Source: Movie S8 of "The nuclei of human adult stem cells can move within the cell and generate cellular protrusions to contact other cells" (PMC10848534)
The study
The authors culture human bone marrow-derived mesenchymal stem cells (passages 3-4, from healthy donors), put them in neural induction medium (serum-free medium with retinoic acid and dibutyryl cAMP), and follow the cells and their nuclei by live imaging.

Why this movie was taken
It is part of the description of nuclei during neural induction. Cells were transfected with histone H2B-eGFP, which labels chromatin, so green shows the nuclei of transfected cells only; untransfected cells and cell bodies are not labelled. This is a single panel with the fluorescence channel alone; a companion movie combines it with phase contrast. Widefield microscope, 40X objective, one image every 10 min, within the first 70 h after induction medium was added. The cells in a culture do not all respond at the same time or rate. No clock or scale bar is seen in the two frames checked; the exact start time is not stated. The file repeats frames (3147 frames, about 415 distinct).

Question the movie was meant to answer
What, if anything, happens to the shape and position of the nucleus over time in neural induction medium?

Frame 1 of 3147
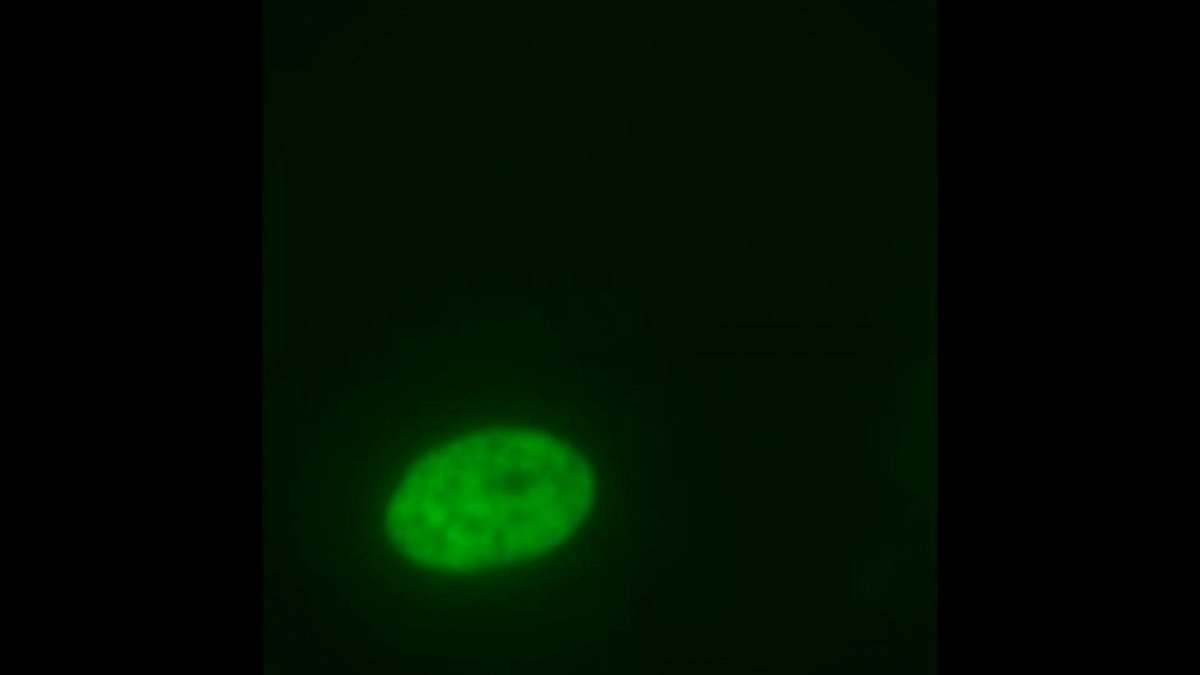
A single transfected mesenchymal stem cell from human bone marrow reports its chromatin here through H2B-eGFP, a histone built into its nucleosomes. The nucleus is in interphase: the chromatin fills a smooth oval, with no condensed chromosomes, and its mottling reflects denser and looser regions. The dark patch off-centre is most likely a nucleolus, where ribosomal RNA genes are transcribed and histone-bound DNA is sparse.

In other spread, adherent cells, actin fibres running over the nucleus and adhesions to the substrate press it flat, while the LINC complex ties its envelope to actin, microtubules and intermediate filaments, and lamins resist deformation. The broad, unindented outline here fits that balance, although a widefield view cannot measure height. Retinoic acid acts through nuclear receptors on transcription, and dibutyryl cAMP activates PKA, which in many cells loosens stress fibres and lets the body retract. The experiment asks whether such a shift in forces, or in nuclear stiffness, reshapes or moves the nucleus.

So far this nucleus shows no sign of deformation, but the time since induction is unknown, so it may not be a true untreated baseline. The dark surroundings may hold unlabelled cells, and without this cell's outline, nuclear movement inside the cell cannot yet be told from migration of the whole cell.

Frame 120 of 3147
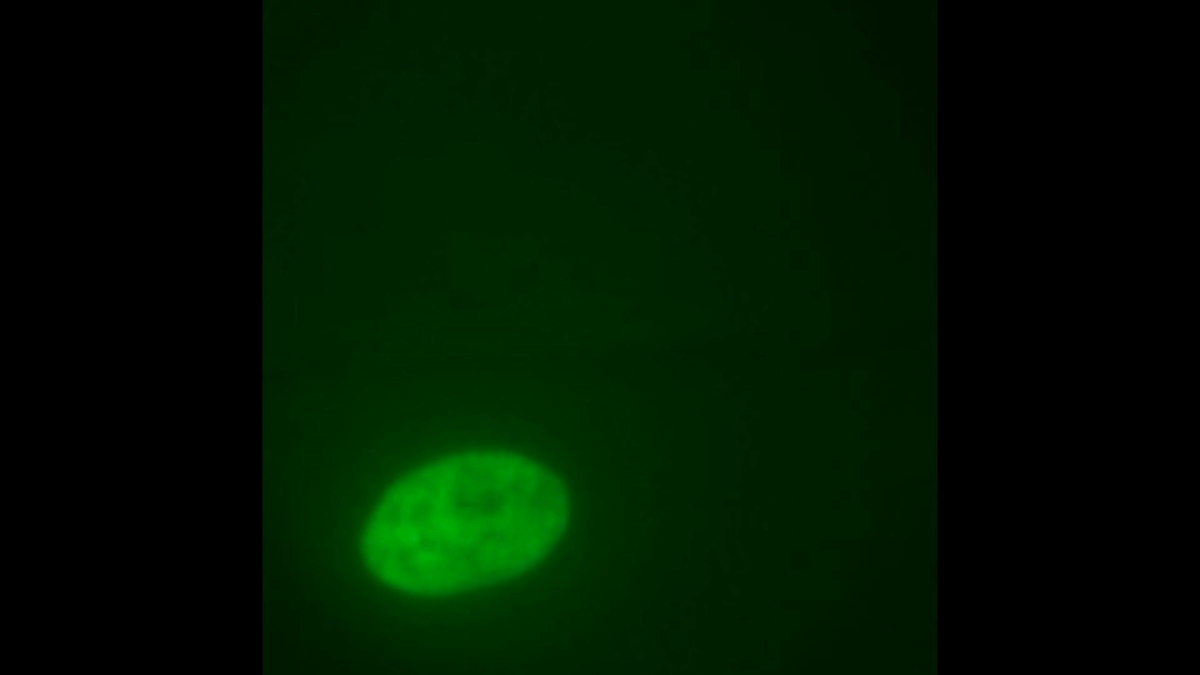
Over roughly two and a half hours, as estimated from the frame count, the nucleus keeps its smooth oval shape while wandering and rocking in place. It shifts back and forth, ending only about a sixth of its length from where it began, and its long axis tips a few degrees one way and returns. Stage drift could add to the shift but would not make one nucleus rock. The likely cause is fluctuating pull from actomyosin and microtubule motors through the LINC complex, roughly balanced over time, with lamins and chromatin stiff enough that the nucleus moves as a unit.

Inside, the chromatin-poor area around the probable nucleolus has broadened and stays broader. Nucleolar or chromatin rearrangement could do this, as could a slight tilt or focus change. There is no sustained travel or deformation yet, so either this cell has not responded or its early response spares the nucleus. The stronger surrounding haze is not chromatin and says nothing about H2B expression.

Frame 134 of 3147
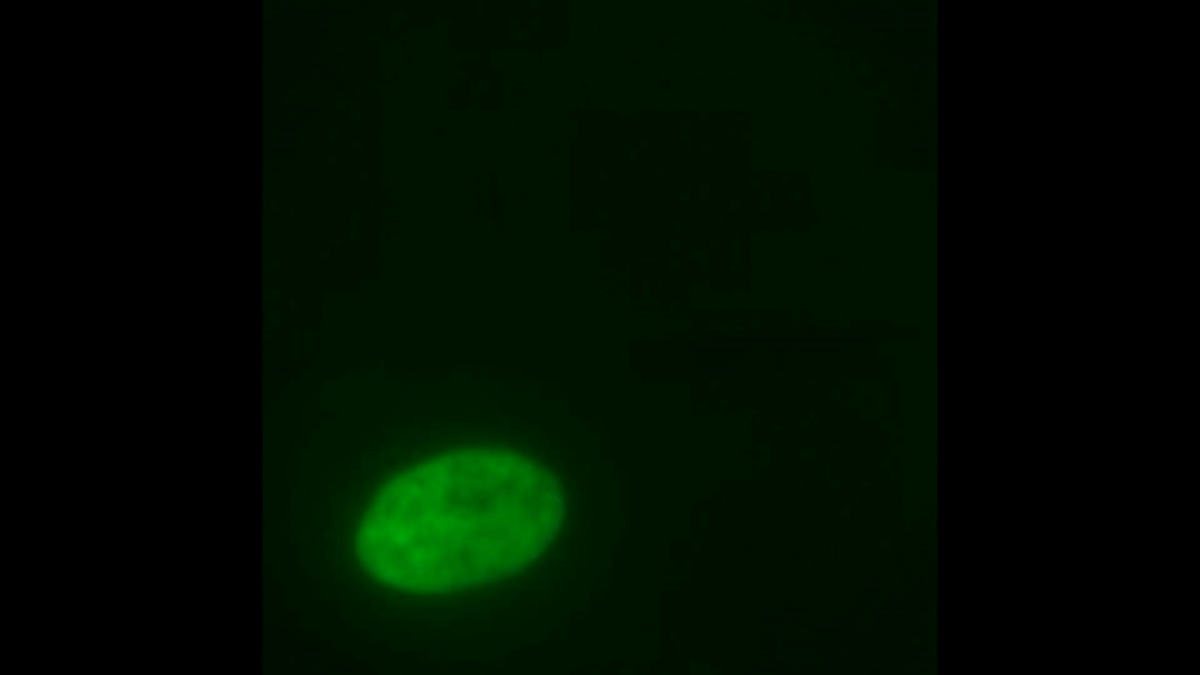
Little changes over these roughly 20 minutes, only about two acquired images: the nucleus remains a smooth interphase oval and shifts by only about 3% of its length, with no clear rotation or bending. A step this small fits the balanced cytoskeletal jostling proposed earlier, though stage drift could also produce it.

The chromatin travels with the envelope. The broad chromatin-poor area around the probable nucleolus and the denser patches near one end keep their relative positions, so the nucleus is behaving as one mechanically coherent body. In other interphase cells, chromatin is similarly constrained over large distances, partly through its attachments to the lamina. The slightly softer texture is more likely a focus change than decondensation.

The nuclear H2B-eGFP signal dims slightly while the surrounding haze falls strongly, which probably reflects illumination or background rather than histone loss. Any response to induction has yet to reach this nucleus's shape.

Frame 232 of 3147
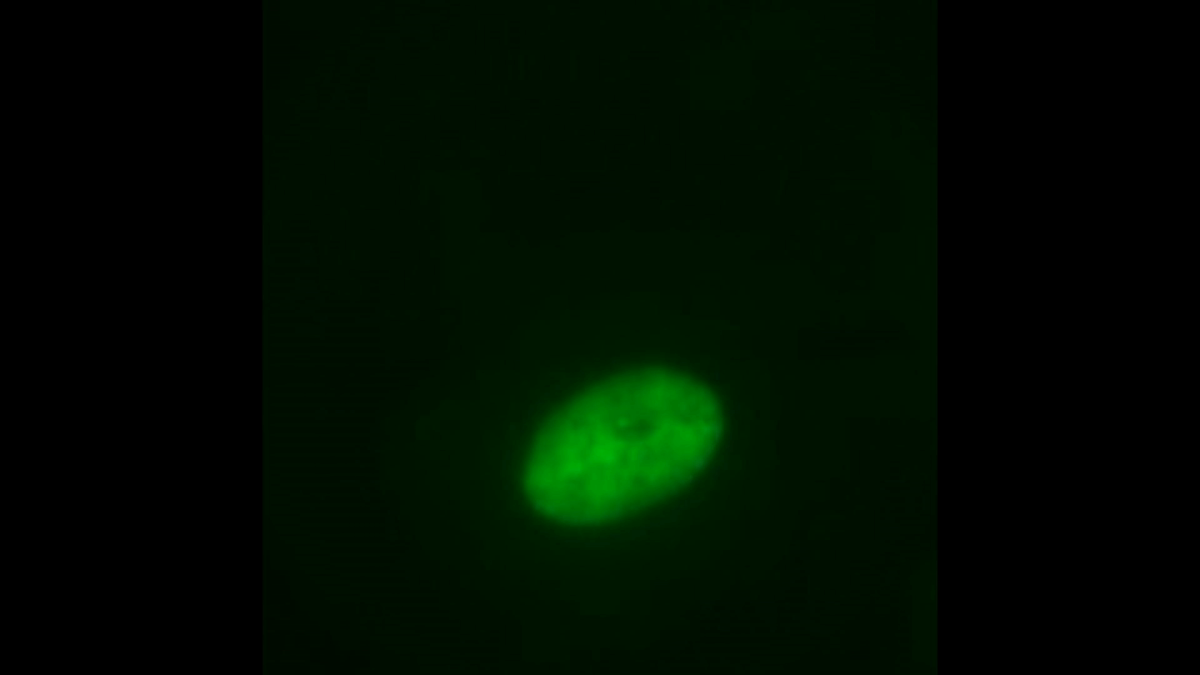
The nucleus has begun sustained travel, which the earlier interval lacked. In a little over two hours, as estimated from the frame count, it moves about 0.85 of its own length, at least doubling its pace in the final 45 minutes. As it speeds up, its long axis swings some 15-20° until it points nearly along the path. In the companion phase-contrast recording of this same cell, a fixed scratch in the dish stays within about 2% of a nuclear length, so stage drift does not explain the travel. A net directional cytoskeletal force probably now outweighs the balanced jostling, through actomyosin or microtubule motors coupled by LINC. The cell is still too flat for its outline to be followed, so nuclear repositioning and whole-cell migration both remain possible, and untreated stem cells also migrate.

The nucleus stays a smooth oval of nearly unchanged proportions, so it is carried and turned without visible squeezing. The chromatin-poor area contracts around the probable nucleolus, reversing its earlier broadening. Nucleolar rearrangement could explain this, but so could changed focus or tilt.

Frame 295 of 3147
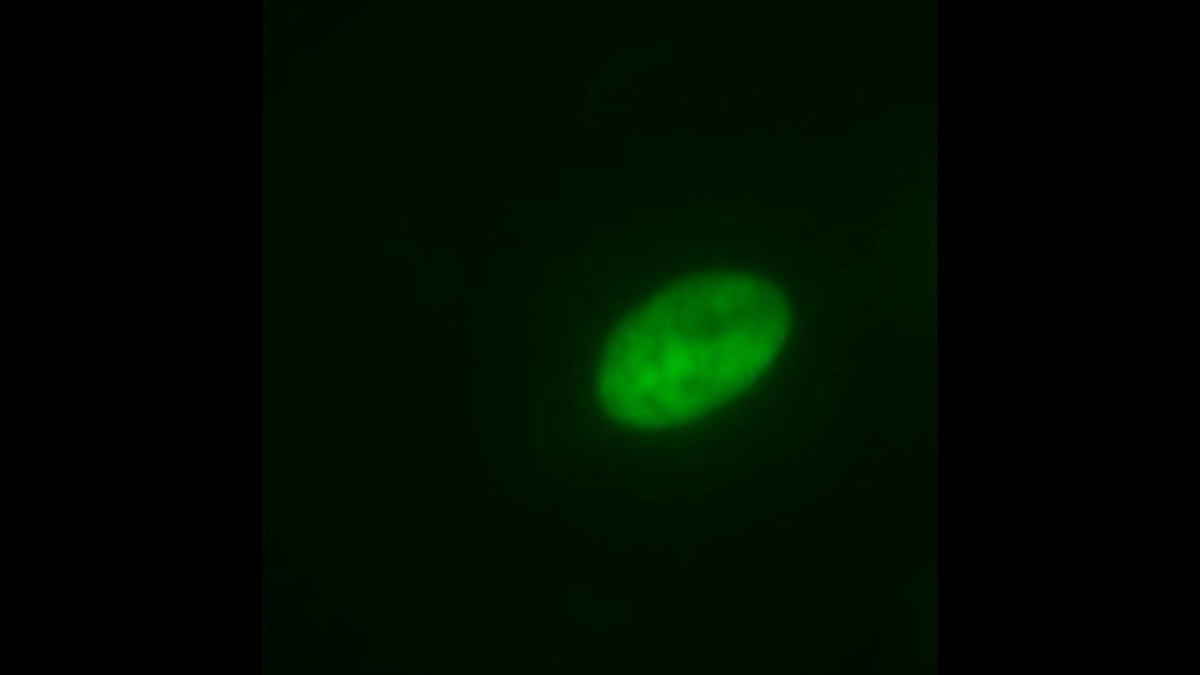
The nucleus keeps travelling in the same general direction, but in bursts rather than steadily. Over about 80 minutes, by frame count, it covers about half its length. Most of that comes in two quick advances in the first half, separated by a near-pause, and then it slows to a creep. Intermittent force would explain this, such as motor pulling or adhesion release followed by resistance; a fixed scratch in the dish, seen in the companion recording of the same cell, does not move with these steps, so they are not stage shifts. Its path also bends away from its long axis, which barely turns, so the earlier alignment with travel was not maintained.

The outline stays a nearly unchanged oval, but H2B-eGFP becomes uneven: from mid-interval to its end, the flank containing the probable nucleolus is dimmer than the opposite flank. Because widefield signal sums through depth, that flank is perhaps thinner or the nucleus tilted, as uneven cytoskeletal pressure could produce. Chromatin redistribution or defocus could look similar. This is not yet clear deformation.

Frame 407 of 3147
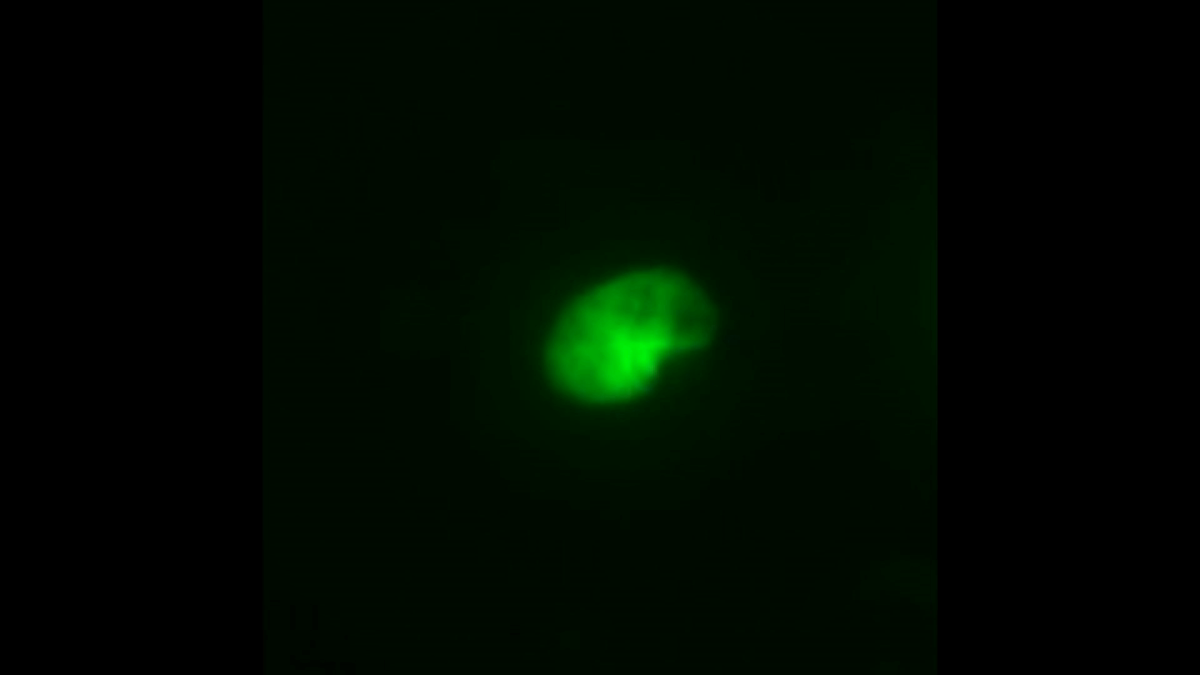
The nucleus now deforms for the first time in this movie, changing from an oval to a kidney shape over about two and a half hours by frame count. It first advances and turns some 30°, still smooth. Then it reverses direction, and a shallow dent appears on the flank opposite the probable nucleolus. The dent deepens gradually, then sharpens into a notch in the last half hour as the nucleus shortens and turns back.

The projected area falls by about a third, most of it in the last 40 minutes, so flattening is probably being lost as well as one side pressed in. Lower cell spreading would let a flattened envelope slacken and fold, because the lamina of less spread cells carries excess surface in folds [PMC10308086]; a local push from actin cables, microtubules or crowded cytoplasm could decide where. The companion phase-contrast recording shows granular cytoplasm against this flank. H2B-eGFP brightens beside the notch while the lobe beyond it stays dim and total nuclear signal does not rise, suggesting chromatin stacked thicker there, although local compaction is possible. No separate condensed chromosomes or fragments suggest mitosis or apoptosis.

The uneven flank brightness of the last interval evens out before the dent forms, so it is not the dent's direct beginning.

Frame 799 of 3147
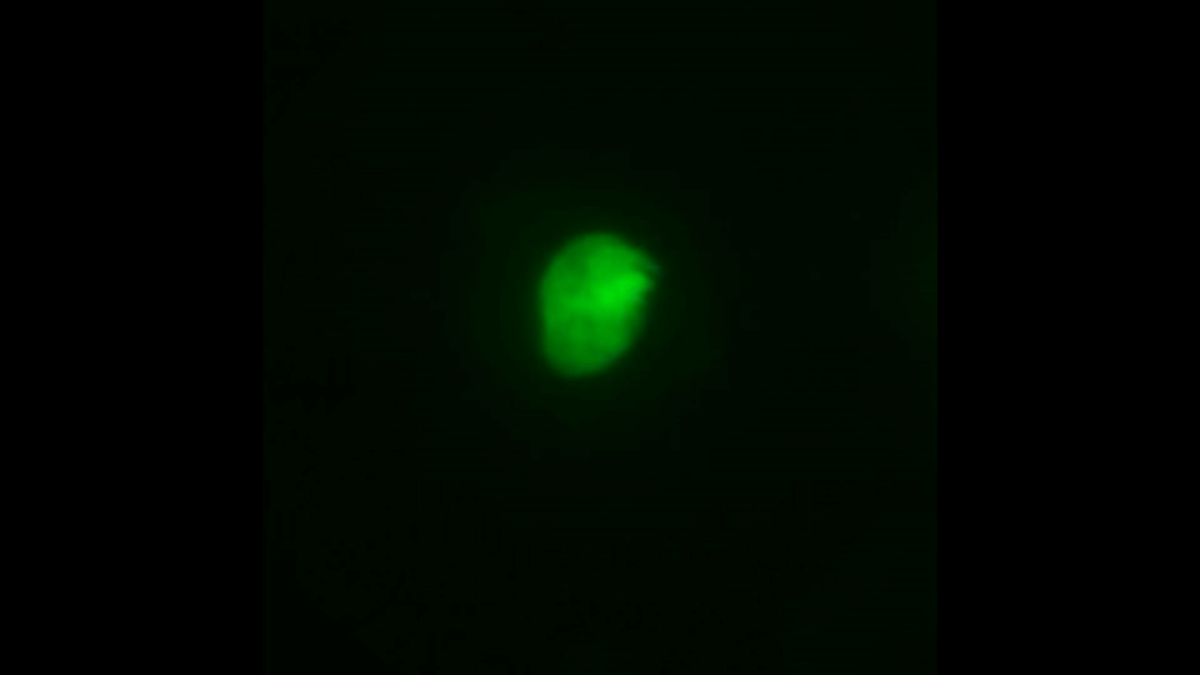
The nucleus keeps its one-sided deformation for about eight and a half hours by frame count, so the notch was no brief dent, but remodels it. In the first three hours or so, the dim lobe beyond the notch shrinks into a narrow hook, and the nucleus becomes more compact and turns its long axis roughly 30°, although loss of the lobe accounts for part of that turn. The hook then splits into small points separated by dark grooves, which persist for hours before shortening to a small beak.

Dark gaps entering from one flank suggest a pleated envelope that excludes chromatin. Cytoskeletal bundles, perhaps microtubules or intermediate filaments near the centrosome, may press in the grooves, while LINC-coupled pulling could sharpen the points. Alternatively, a less spread cell may leave excess envelope that folds. H2B-eGFP stays brightest beside the grooves, consistent with thicker stacked chromatin. The nucleus remains in interphase and wanders, ending only about a quarter of its length away, so reshaping here outlasts the earlier directed travel.

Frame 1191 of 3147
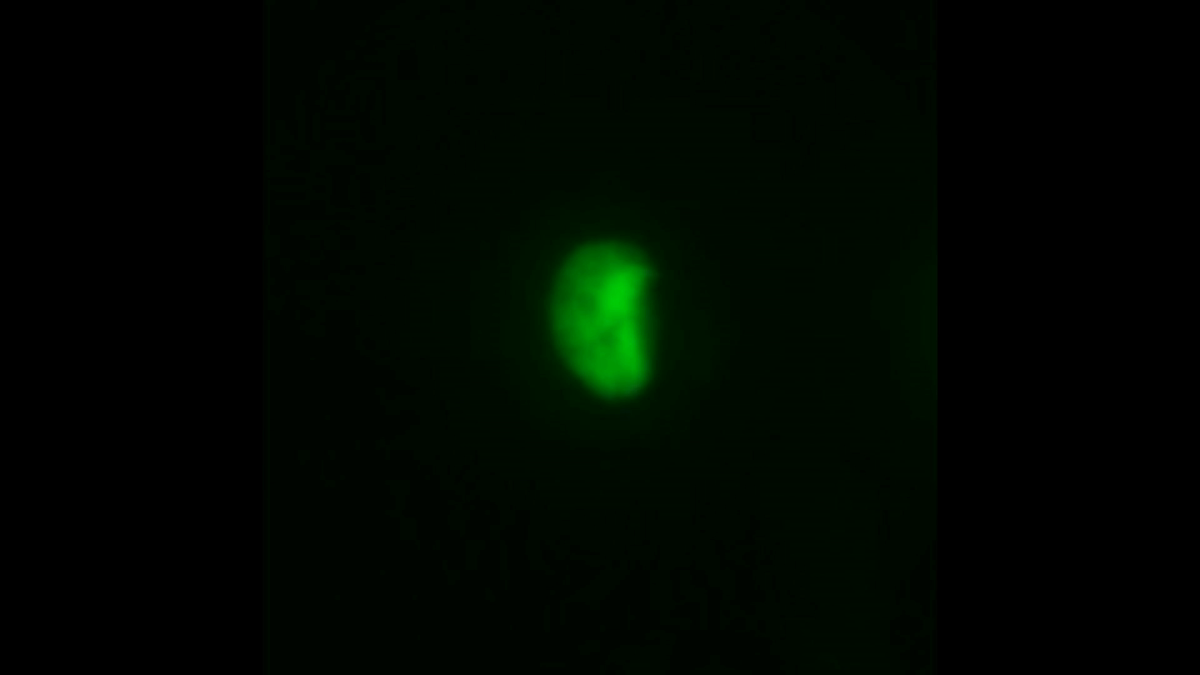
The nucleus spreads its local indentation along the whole flank, going from a beaked oval to a half-moon over about eight and a half hours by frame count. In the first four hours or so it lengthens, and the flank below the beak hollows. The H2B-eGFP-bright patch beside the grooves stretches into a ridge along that edge, while the opposite flank stays smoothly rounded. Small teeth come and go, and by the end the beak is a nub and the flank is nearly straight.

A broader load is probably now pressing this side. In the companion phase-contrast recording of the same cell, the cytoplasm of the drawing-in cell body comes to lie along this flank while the smooth flank follows the cell edge, so the load may simply be the cell's own crowded contents, with microtubules and intermediate filaments among them. The bright ridge suggests a thickened or folded margin. The nucleus could instead have rolled partly onto its edge, which would also narrow and brighten it.

It travels some 0.4 of its length away and returns, with its axis swinging 30-40° in the last hour and a half. The deformed flank turns with it, so the indentation and its cause move together.

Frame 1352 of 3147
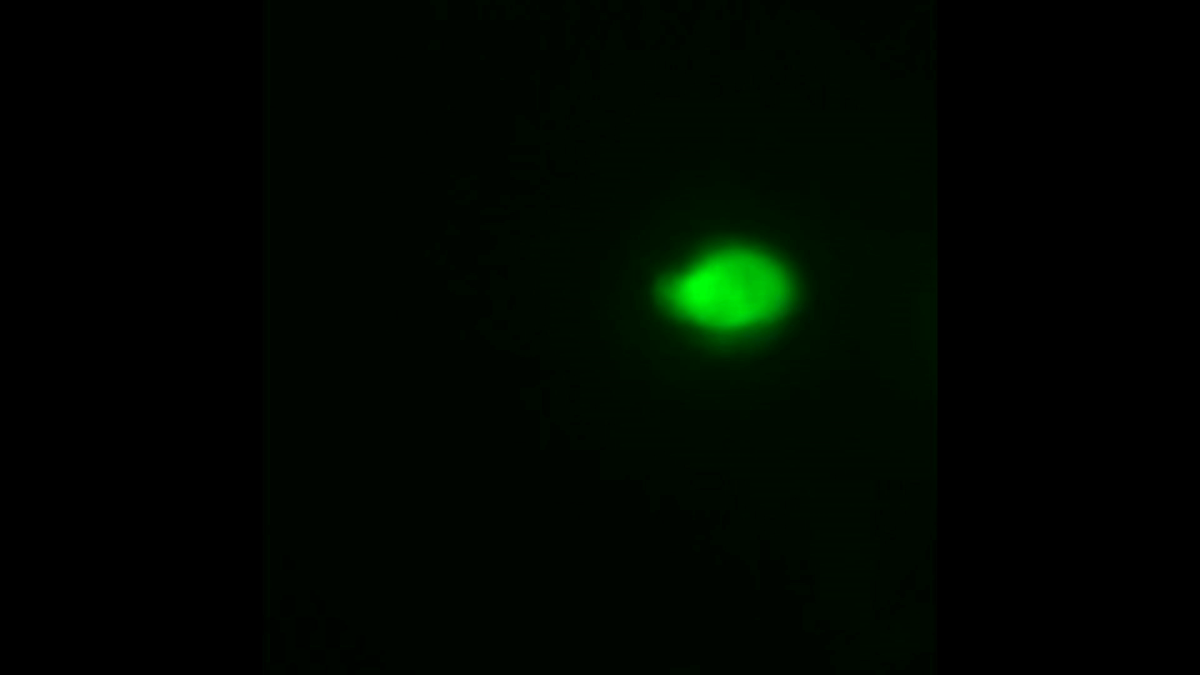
The nucleus abruptly becomes compact and drives across its own cell. For about three hours by frame count, it had kept its half-moon form, beak and bright ridge while moving about half its length away, rocking some 50° and mostly returning. Then, within roughly 35 minutes, it moves about 0.9 of its length toward the side its indented flank had faced. It passes through a nearly round outline to a smaller egg shape, with its long axis along the path and a dim tip trailing behind.

In the companion phase-contrast recording of the same cell, the body has already drawn in before this dash and its cytoplasm fills the side the hollow faces. The nucleus moves into that space much farther than the cell outline shifts. Force inside the cell, from motors or cortical actomyosin acting through LINC, is therefore likelier than retraction of the whole cell. Projected area falls by about a third as H2B-eGFP brightens sharply, consistent with chromatin stacking deeper, and the blurred halo suggests out-of-focus depth. The tip could be envelope held back by attachments or squeezed, but it cannot be matched confidently to the old beak. Early mitotic rounding or apoptotic shrinkage cannot be excluded at this point, though neither separate chromosomes nor fragments are visible.

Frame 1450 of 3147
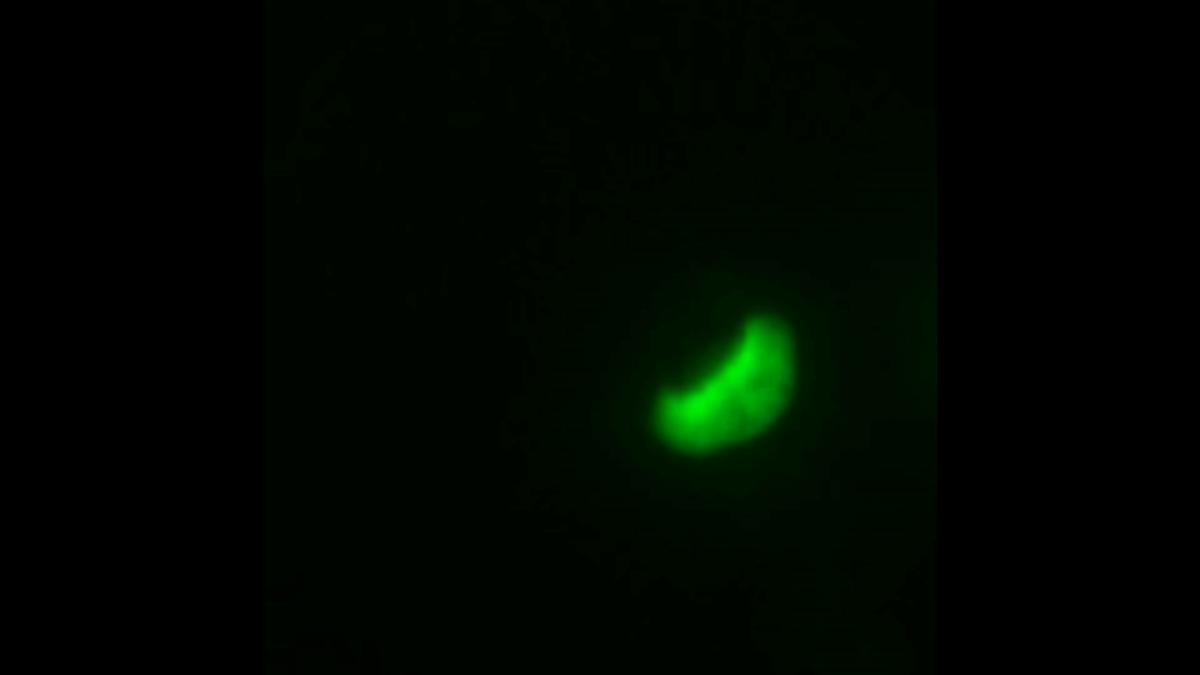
The nucleus leaves its compact state and quickly becomes a crescent, so the compaction was reversible; this argues against early mitosis or apoptotic shrinkage. Over just over two hours by frame count, it first rounds up and loses its dim tip, then hollows on one flank within about 45 minutes. It next lengthens and narrows as H2B-eGFP dims, which fits chromatin spreading thinner, and finally bends more deeply.

The old hollow was lost while the nucleus was compact, and the new one opens toward the side the nucleus came from, opposite to its direction before the dash. The companion phase-contrast recording of the same cell shows why: the nucleus has reached the far edge of the rounded body, and the cytoplasm now lies behind it. It has therefore moved past the cytoplasm rather than turning over together with it, and it is again indented on the flank that faces the cell interior. That makes the bulk of the cell contents, held in by the cell cortex, a better candidate for the deforming load than a small perinuclear body alone. The ridge of stronger H2B-eGFP again lines the hollow, supporting a thickened or folded margin. The long axis then swings 70-80° with the hollow following, while the nucleus drifts about half its length along that edge.

